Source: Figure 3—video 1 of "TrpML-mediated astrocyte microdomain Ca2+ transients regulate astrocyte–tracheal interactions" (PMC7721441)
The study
The authors image calcium signals in the fine processes of Drosophila larval astrocytes, and study how they are generated and what they do in the central nervous system (CNS). Tracheae are the gas-filled tubes that carry out gas exchange in insect tissue; in the CNS their branches bear thin, actin-rich filopodia.

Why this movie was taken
To film astrocyte calcium and tracheal filopodia together in an acutely dissected, wild-type third-instar larval CNS, with no drug mentioned. Three panels show the same field. Left: membrane-tethered calcium sensor myr-GCaMP5a in astrocytes (alrm>), grey, brighter when calcium rises. Middle: membrane marker myr-tdTomato in tracheal cells (btl>), red to yellow by brightness. Right: merge. Spinning-disk confocal, the two channels taken alternately; images spanned 5 µm in depth to keep filopodia in focus. The printed clock runs from 0 to 304 s; about 57 distinct frames suggest roughly 5 s per frame. No scale bar is visible in the frames seen.

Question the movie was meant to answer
How do tracheal filopodia and astrocyte calcium signals each behave over time, and is there any relation between them in place or timing?

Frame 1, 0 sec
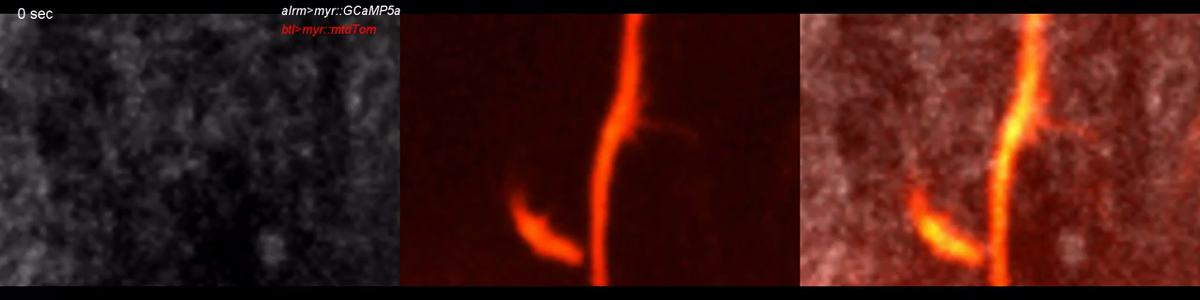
The tissue is larval CNS neuropil, where astrocytes weave fine membranous processes among synapses and around the gas-filled tracheal branches that bring oxygen in. Tracheal cells, in turn, push thin, actin-rich filopodia into this meshwork, and such protrusions generally explore by extending and retracting through actin assembly and disassembly. Astrocyte processes elsewhere show brief, local calcium rises that need not involve the whole cell. Because myr-GCaMP5a sits at the astrocyte membrane, it should catch such events in processes too fine to resolve singly. The experiment asks whether these events and filopodial movement coincide in place or time.

At the start the astrocytes look mostly quiet. Their sensor gives a dim, mottled signal, probably resting calcium in densely packed processes, with one slightly brighter patch beside the lower trachea that could be a weak calcium rise or simply more membrane. Myr-tdTomato outlines one continuous tracheal branch and a shorter piece that probably passes out of the imaged depth. From a bend in the main branch, a broad-based filopodium tapers into the astrocyte territory, with shorter protrusions near its base. No strong astrocyte signal surrounds it yet. One frame cannot tell whether it is growing, paused or retracting.

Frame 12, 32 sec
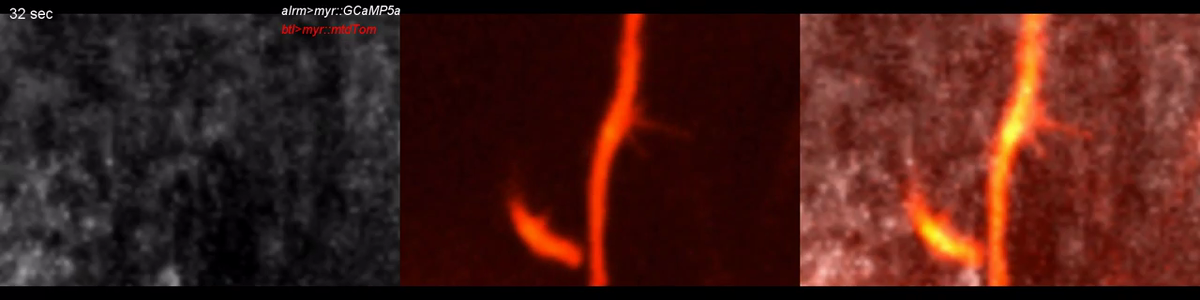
The astrocytes show small, local calcium fluctuations rather than a strong shared rise. The patch beside the lower trachea dims by 16 s but returns faintly in the same place by 32 s, so a stable knot of membrane moving through focus is as likely as a repeated calcium rise. Another faint patch appears near the tracheal bend at 16 s and fades by 32 s. Processes around the shorter tracheal piece brighten somewhat, and the clearest event is a spot by its lower end at 32 s, several times brighter than one image earlier. With images 16 s apart, as the clock shows, faster events would be caught only once or missed.

The tracheal filopodia behave independently of one another. A small spike on the shorter piece lengthens by 16 s and is shorter again at 32 s, probably through local actin assembly and then disassembly. The main filopodium keeps nearly the same reach, while a short protrusion beneath its base becomes clearer. These calcium changes do not yet establish any link with this movement.

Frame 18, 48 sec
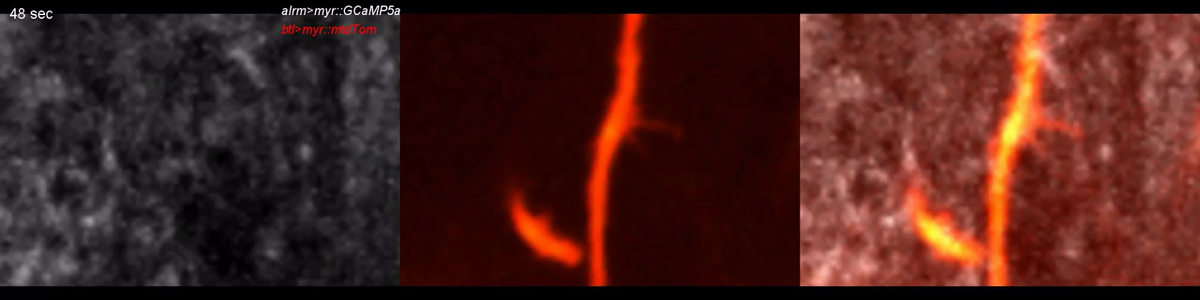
Astrocyte calcium now rises at three separate places, which fits local signalling in individual processes or small bundles rather than a wave through the network. One narrow stretch lies along the main trachea just above the bend that bears the filopodium, another continues from the upper end of the shorter piece, and a compact spot lights about one trachea-width beyond where the filopodium's tip stood at 32 s. The spot by the shorter piece's lower end is weaker. The whole sensor field is also brighter than at 16 s, by roughly half, which could be a broad mild calcium rise or simply a change of focus.

The main filopodium has lost about a fifth of its reach, and the short protrusion beneath its base is fainter. This is probably retraction as actin disassembly outpaces assembly, though a tip tilting out of focus would look similar. Calcium therefore rises near both its base and its tip as it shortens, but one image every 16 s cannot show which change came first. It is a coincidence to watch, not yet a link.

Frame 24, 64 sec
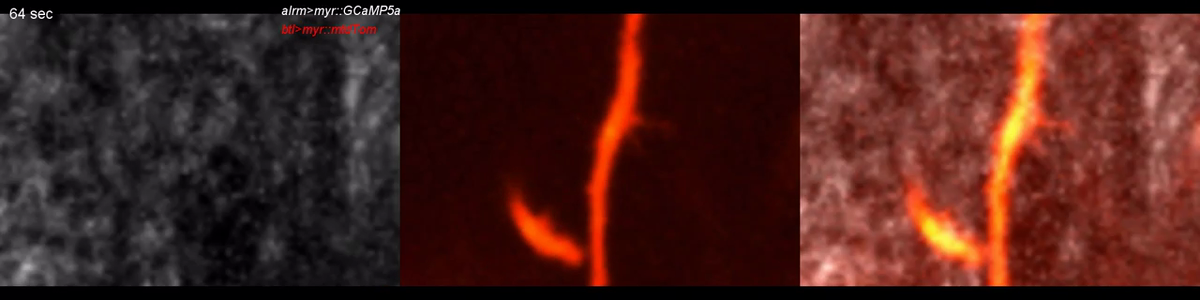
Astrocyte calcium has moved to a different set of processes. Both narrow stretches lit at 48 s, beside the main trachea and at the upper end of the shorter piece, are back near background, and so is the spot beyond the filopodium's tip, so those rises lasted at most about 32 s. A longer, roughly straight stretch now brightens well beyond the filopodium's tip, probably calcium entering or being released within one process or an aligned bundle. The in-focus texture has changed too, so a small focus shift may add to the contrast.

The main filopodium has shortened again, to about two thirds of its first reach, and its outer part is fainter, while the trachea and the shorter piece hold their shape. A second step in the same direction favours real retraction, probably net actin loss, over tilt alone. It continues after the calcium near its base and tip has faded, and the new signal does not touch its tip. A delayed effect of the earlier rises remains possible, but one filopodium cannot establish it.

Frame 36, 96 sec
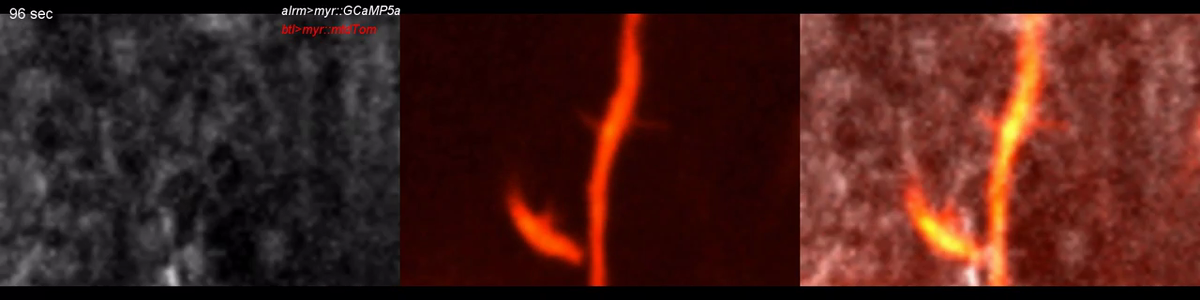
Astrocyte calcium has shifted sites again. The straight stretch beyond the filopodium fades by 80 s, while a signal begins beside the lower end of the shorter tracheal piece, where a spot also lit at 32 s, and by 96 s it is the brightest in the field, with spots on either side of that end. Seen in two successive images and strengthening, it is probably a real local rise at a site that fires repeatedly. A weaker patch also brightens beside the uppermost main trachea at 96 s. A thin strand above the shorter piece's upper end, near the stretch lit at 48 s, stands out again, though sharper texture could contribute.

The trachea turns over its protrusions at the bend: a new spike emerges on the side opposite the main filopodium at 80 s and is clearer at 96 s, while the short protrusion beneath the filopodium's base disappears. The main filopodium keeps roughly its reach, so its retraction has paused. No strong calcium signal accompanies the new spike, and the brightest calcium rise has so far brought no obvious retraction of the shorter piece.

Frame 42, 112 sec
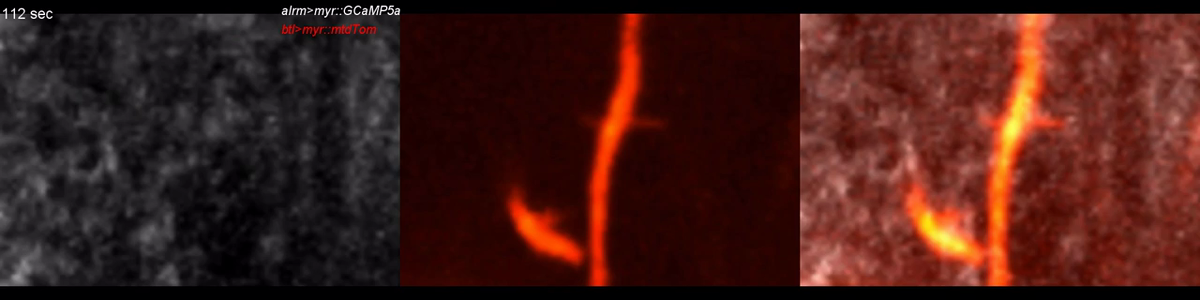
The astrocytes end the strongest calcium rise so far: both spots beside the lower end of the shorter tracheal piece drop back towards background, leaving only a diffuse haze. The rise was visible in two successive images, so it lasted between about 16 and 48 s, presumably until pumps and exchangers cleared the calcium. The whole sensor field is also slightly dimmer, so a focus shift may exaggerate the loss. By the upper end of the same piece, the faint strand seen at 96 s is now a short, brighter segment, which could be a weak renewed rise in that process or membrane coming into focus.

The shorter tracheal piece starts to extend rather than withdraw: a faint, thin extension now leaves its small spike toward the main trachea, probably by actin assembly, in the image after the nearby calcium peak. That event gives no support for a prompt retracting effect. The main filopodium holds its reach and is slightly more distinct, so its retraction remains paused, while the newer spike opposite looks a little fainter and shorter, possibly just from tilt.

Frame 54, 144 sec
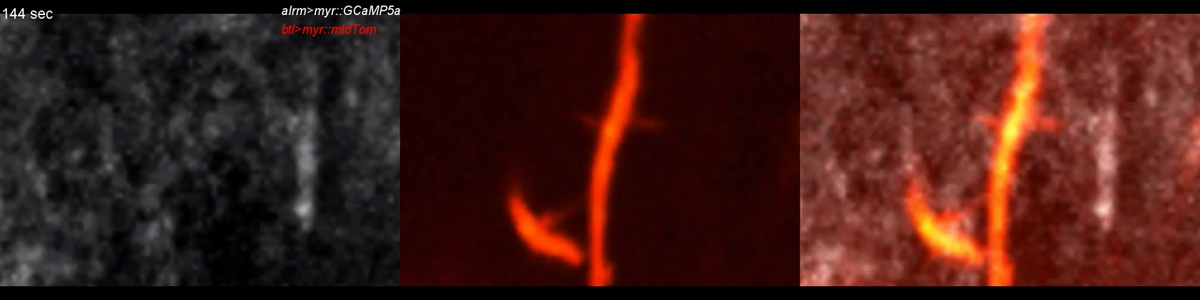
The astrocytes produce two separate calcium rises in turn, so activity keeps hopping between local domains. At 128 s the haze left in the notch between the shorter tracheal piece and its small spike brightens into a compact spot, and by 144 s it is haze again. This lies close to one of the sites active at 96 s, which suggests repeated firing there. At 144 s a straight stretch beyond the main filopodium's tip lights up strongly, with a bright knot at its lower end. It runs parallel to the stretch lit at 64 s but about two trachea-widths nearer the trachea, so it is probably a different process; the spot seen at 48 s lay on this line.

The shorter piece's spike sends a longer, thinner extension across the gap at 128 s, beside the calcium spot, and by 144 s it reaches the main trachea as that calcium falls, probably by net actin assembly. Here calcium accompanies growth, not withdrawal, but the order is unresolved. A low bulge also forms on the lower main trachea, away from the calcium. The main filopodium barely changes, and the new rise does not touch its tip.

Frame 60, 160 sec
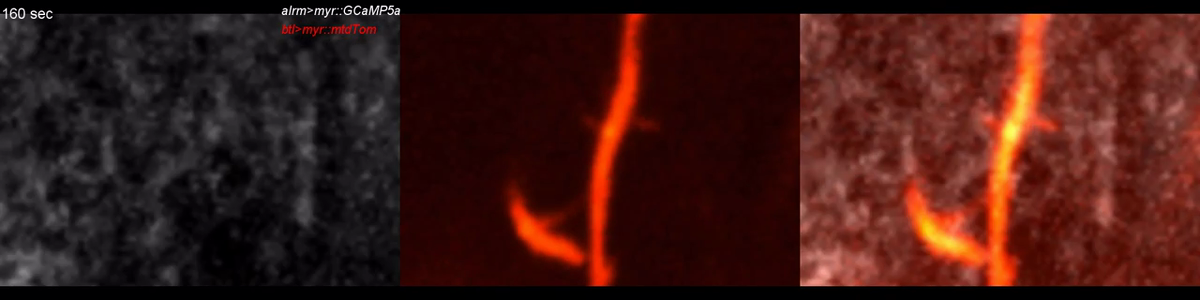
The astrocyte process beyond the main filopodium is part-way through clearing its calcium. The straight stretch and its bright knot fall to about half their height above the surroundings, still well above their level before the rise, presumably as pumps and exchangers work against whatever entry or release persists. The event therefore spans at least two images and is slower to end than most earlier rises. The whole length dims together, with no bright front moving into neighbouring processes, although a wave could pass between images. The haze beside the shorter piece's spike also fades, and no new strong site replaces it.

The tracheal filopodia respond little. The main filopodium angles differently and is slightly shorter, although the lit stretch does not touch its tip. The shorter piece's thin extension still bridges to the main trachea after its nearby calcium has gone, so sustained calcium is apparently not needed to hold it out.

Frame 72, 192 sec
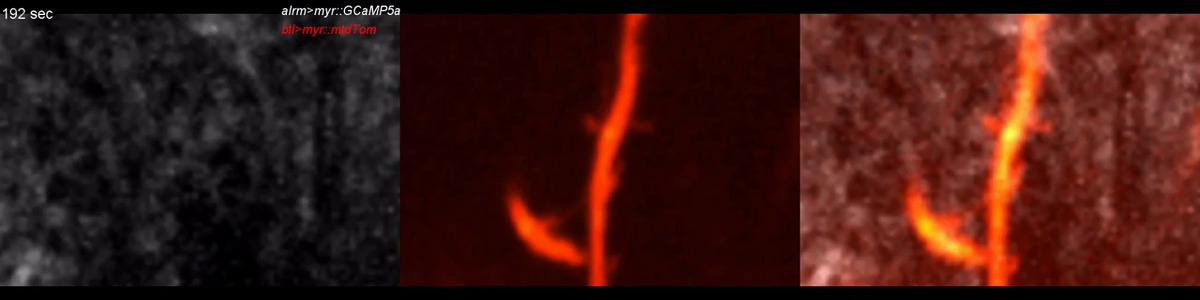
The astrocytes light several sets of processes, most of which dim within one image. At 176 s a compact calcium rise appears beside the upper main trachea, where a weaker patch lit at 96 s, with a strand that crosses the branch obliquely along the line lit at 48 s and ends in a small spot just beyond the main filopodium's tip. A second thin strand brightens between the bend and the shorter piece, reaching its notch. By 192 s both strands have largely faded, leaving a remnant at the upper site. The straight stretch that lit at 144 s stays half raised at 176 s, with its knot slightly brighter again, then wanes by 192 s.

The main filopodium is a little shorter by 192 s, after calcium appeared near its tip, which fits local retraction but also tilt or its earlier slow shortening. The shorter piece's extension gives a counterexample: it still bridges to the main trachea at 192 s although the strand at its notch lit at 176 s. The spike opposite the main filopodium thickens, a low bulge forms beneath the bend, and the bulge on the lower trachea sharpens into a spike, so the trachea shows no general withdrawal.

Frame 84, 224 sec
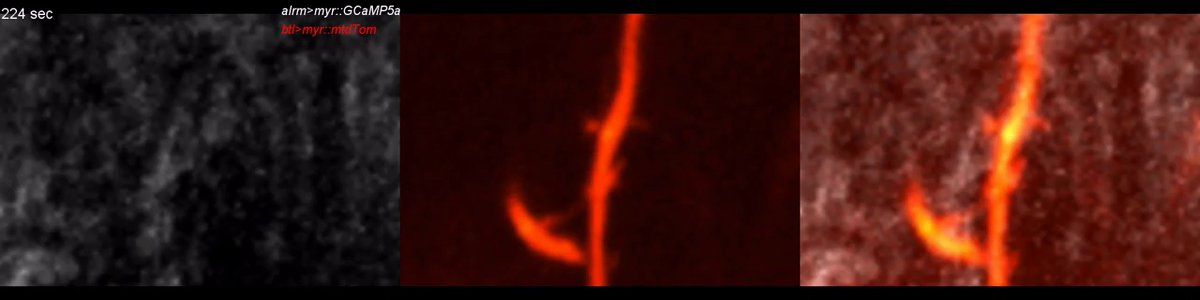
The astrocytes continue to signal in separate local domains, with another likely repeat. At 208 s a short segment beyond the main filopodium brightens, in line with the straight stretch active from 144 s but just past its upper end, and it fades by 224 s. The strand between the bend and the shorter tracheal piece, lit at 176 s, is back near rest at 208 s and broader and brighter at 224 s. This is probably the same process or bundle firing again, roughly 48 s later.

The main filopodium shortens a little further and looks tilted at 224 s, after a calcium rise some distance from its tip. Meanwhile the bulge beneath the bend grows at 208 s and sharpens into a short protrusion by 224 s, probably by local actin assembly. The protrusion opposite the main filopodium swells from a spike into a rounded knob as the strand near it brightens. The thin extension from the shorter piece's spike still bridges to the main trachea at both times, undisturbed so far by the active strand.

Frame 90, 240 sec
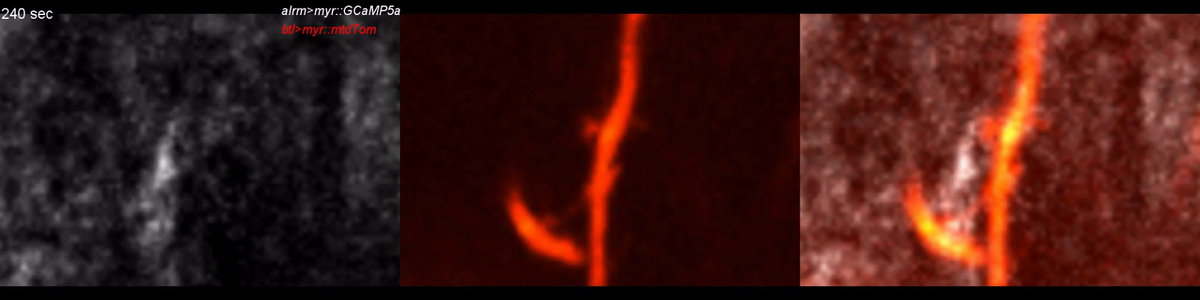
The astrocyte processes between the tracheal bend and the shorter piece build to a strong local calcium rise. The strand that was near rest at 208 s and broader at 224 s is now the brightest in the field, and several spots light below it, around the gap between the shorter piece and the main trachea. A rise growing over successive images is slower than most here, perhaps because neighbouring processes or release sites are recruited in turn. It also supports my reading of repeated firing at this site. A smaller spot lights on the other side of the shorter piece's upper part, and the rest of the field shows no matching surge.

The shorter piece's thin extension lies among these spots and is now thinner and fainter, though it still spans to the main trachea. The calcium rise had begun at 224 s, while the extension looked unchanged, so here calcium comes first, although a slightly changed focus could hide a fine strand. The knob opposite the main filopodium, at the upper end of the lit strand, swells further instead of withdrawing. The main filopodium, on the other side of the trachea, is a short stub, and the protrusion beneath the bend persists. Any effect would have to be local and specific to some protrusions.

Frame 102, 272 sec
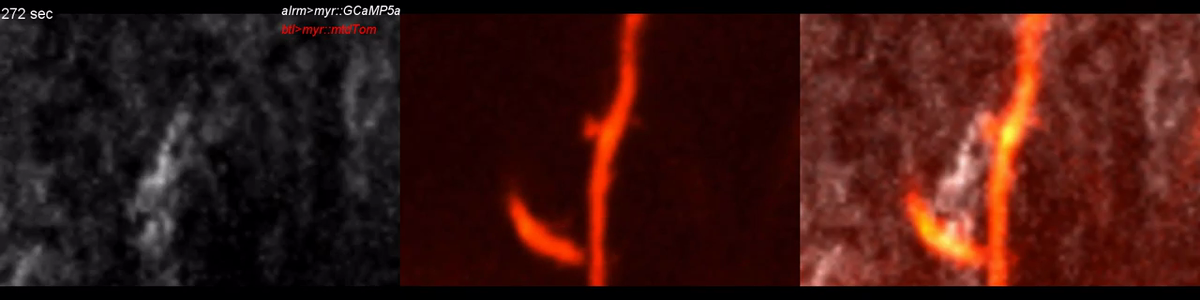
The astrocyte processes between the tracheal bend and the shorter piece sustain their calcium rise, with sites along it signalling out of step. At 256 s the strand stays bright while the spots by the shorter piece dim. By 272 s those spots relight and the lit strand reaches from the knob opposite the main filopodium almost to the notch. This is the longest strong event so far, probably from repeated calcium entry or release in a bundle of processes, with no field-wide surge.

The tracheal cells meanwhile lose thin protrusions. The extension bridging to the main trachea has let go at 256 s, leaving a short curled spur, and by 272 s that spur is reduced to a stub, which supports real retraction beside active astrocytes. However, the protrusion beneath the bend on the far side also disappears by 272 s, away from the strong calcium, and the knob touched by the upper end of the strand grows. A purely local, uniform retracting effect is therefore doubtful: ordinary turnover, a wider-acting signal or a small focus shift could contribute. The main filopodium remains a short stub and the shafts hold.

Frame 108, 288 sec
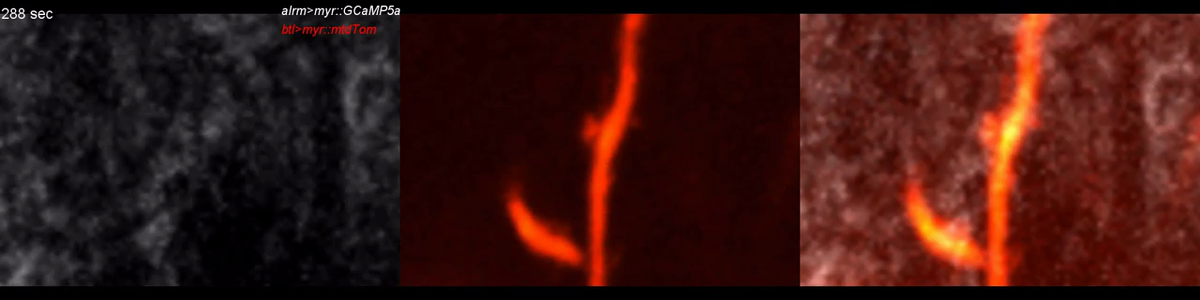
The astrocyte processes between the tracheal bend and the shorter piece shut down their long calcium rise. The strand, still strong at 272 s, falls almost to rest by 288 s, while the spots below it keep a dim haze, presumably as calcium entry or release stops and pumps and exchangers clear what remains. The strand was clearly raised in four successive images, so the episode lasted roughly 48 to 80 s, yet most of its end fits within 16 s. A shared end to the drive would explain this, but ordinary clearance at each site could also finish in one such gap. The surrounding astrocyte texture also changes, so a focus shift may exaggerate the drop, and no strong new site appears.

The tracheal cells barely respond. The main filopodium is only a nub, about a quarter of its first reach, and the knob opposite it stays large. The shorter piece's lost spike and extension have not regrown, and both shafts hold. Falling calcium therefore does not promptly restore protrusions, although any regrowth could take longer than one image.

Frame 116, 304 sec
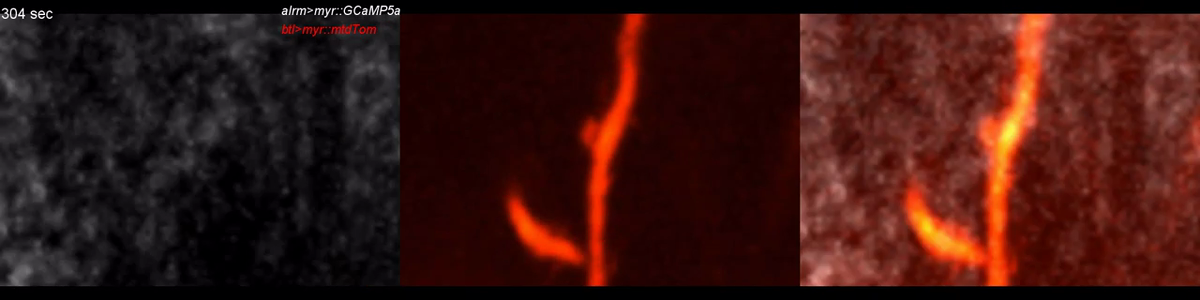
The astrocytes return to a quiet state, with only resting-level, mottled sensor signal. The last haze between the tracheal bend and the shorter piece, including the patch in its notch, fades to background, so the long calcium episode ends here without a rebound by this image. A faint ring of astrocyte membrane, well beyond where the main filopodium once reached, also dims; a small focus shift probably contributes.

The tracheal shafts hold, and the main filopodium is almost gone. The protrusion on the opposite side of the bend, which began as a thin spike, remains a large rounded knob. The lost spike and extension have still not regrown, about 16 s after the calcium fell, though a faint new spike shows on the shorter piece's other flank.

Over the whole movie, astrocyte calcium was local and recurrent. The extension across the gap withdrew beside the longest nearby rise, after it began, but that same extension had grown beside calcium, a knob enlarged against the active strand, and protrusions elsewhere were lost without strong contact. A local influence is plausible; this single field, sampled every 16 s, cannot show cause.

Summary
Larval astrocytes signal through calcium rises in small parts of their process network, while nearby tracheae extend and withdraw actin-rich filopodia. Separate rises lit beside the shorter tracheal piece's lower end at 32 s and again at 80–96 s, beside the trachea, at the shorter piece and beyond the main filopodium's tip at 48 s, along one straight stretch at 64 s, and along another at 144 s that stayed partly raised to about 192 s. Many others lasted one or two images. A strand between the tracheal bend and shorter piece lit at 176 s, then sustained the longest strong rise at 224–272 s before quieting by 288–304 s.

The tracheal shafts held while protrusions turned over. The main filopodium lost about a third of its reach by 64 s, nearly paused to about 144 s, and shrank to a nub by 288–304 s. A spike opposite it appeared at 80–96 s and swelled into a rounded knob from 192 s. The shorter piece's spike sent out a thin extension from 112 s that bridged to the main trachea at 144–240 s, let go by 256 s and was a stub by 272 s.

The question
The movie answers partly. It shows astrocyte calcium rises that are local and intermittent, with no spreading wave seen, and filopodia that extend and retract individually (compare 0, 64, 144, 240 and 304 s). The whole sensor field also brightened mildly at about 48–96 s, which focus alone could explain.

Their relation remains unresolved. The best match is at 224–272 s: the strand beside the bridging extension lit while it was intact, and the extension thinned, detached and withdrew over the next three images. The main filopodium's first shortening at 48 s also came with a calcium spot near its tip. Against a simple rule, the extension grew beside calcium at 128 s, survived the strand's rise at 176 s, and the knob opposite the filopodium enlarged against the strongest rise. In a companion wild-type recording imaged about every 1.7 s, large astrocyte rises typically lasted about 5–20 s at half height, so sampling every 16 s must miss many here. The movie allows a local influence but cannot show cause.

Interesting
1. Some sites probably fire repeatedly: the strand near the bend (176 s and 224–272 s), the oblique strand across the upper trachea (48 s and 176 s) and the shorter piece's lower end (32 s and 80–96 s). This suggests excitable sites. Confidence is moderate. Faster volumetric imaging with single-astrocyte labelling could test recurrence.

2. The long episode built over several images but mostly ended within 16 s. A shared drive, such as a neuromodulator or channel opening, might have stopped, but ordinary clearance at each site is fast enough to explain it. Confidence is low. Imaging transmitter sensors with calcium, and blocking candidate channels or receptors, could test this.

3. Neighbouring protrusions behaved oppositely beside the same active strand: the thin extension withdrew while the knob swelled. Astrocyte calcium may act only on thin filopodia, or the knob may be membrane gathered from a collapsing spike, or each may simply follow its own actin cycle. Confidence is low. Longer imaging with an actin marker, together with local astrocyte calcium activation or buffering, could show whether calcium drives withdrawal and whether lost filopodia regrow.

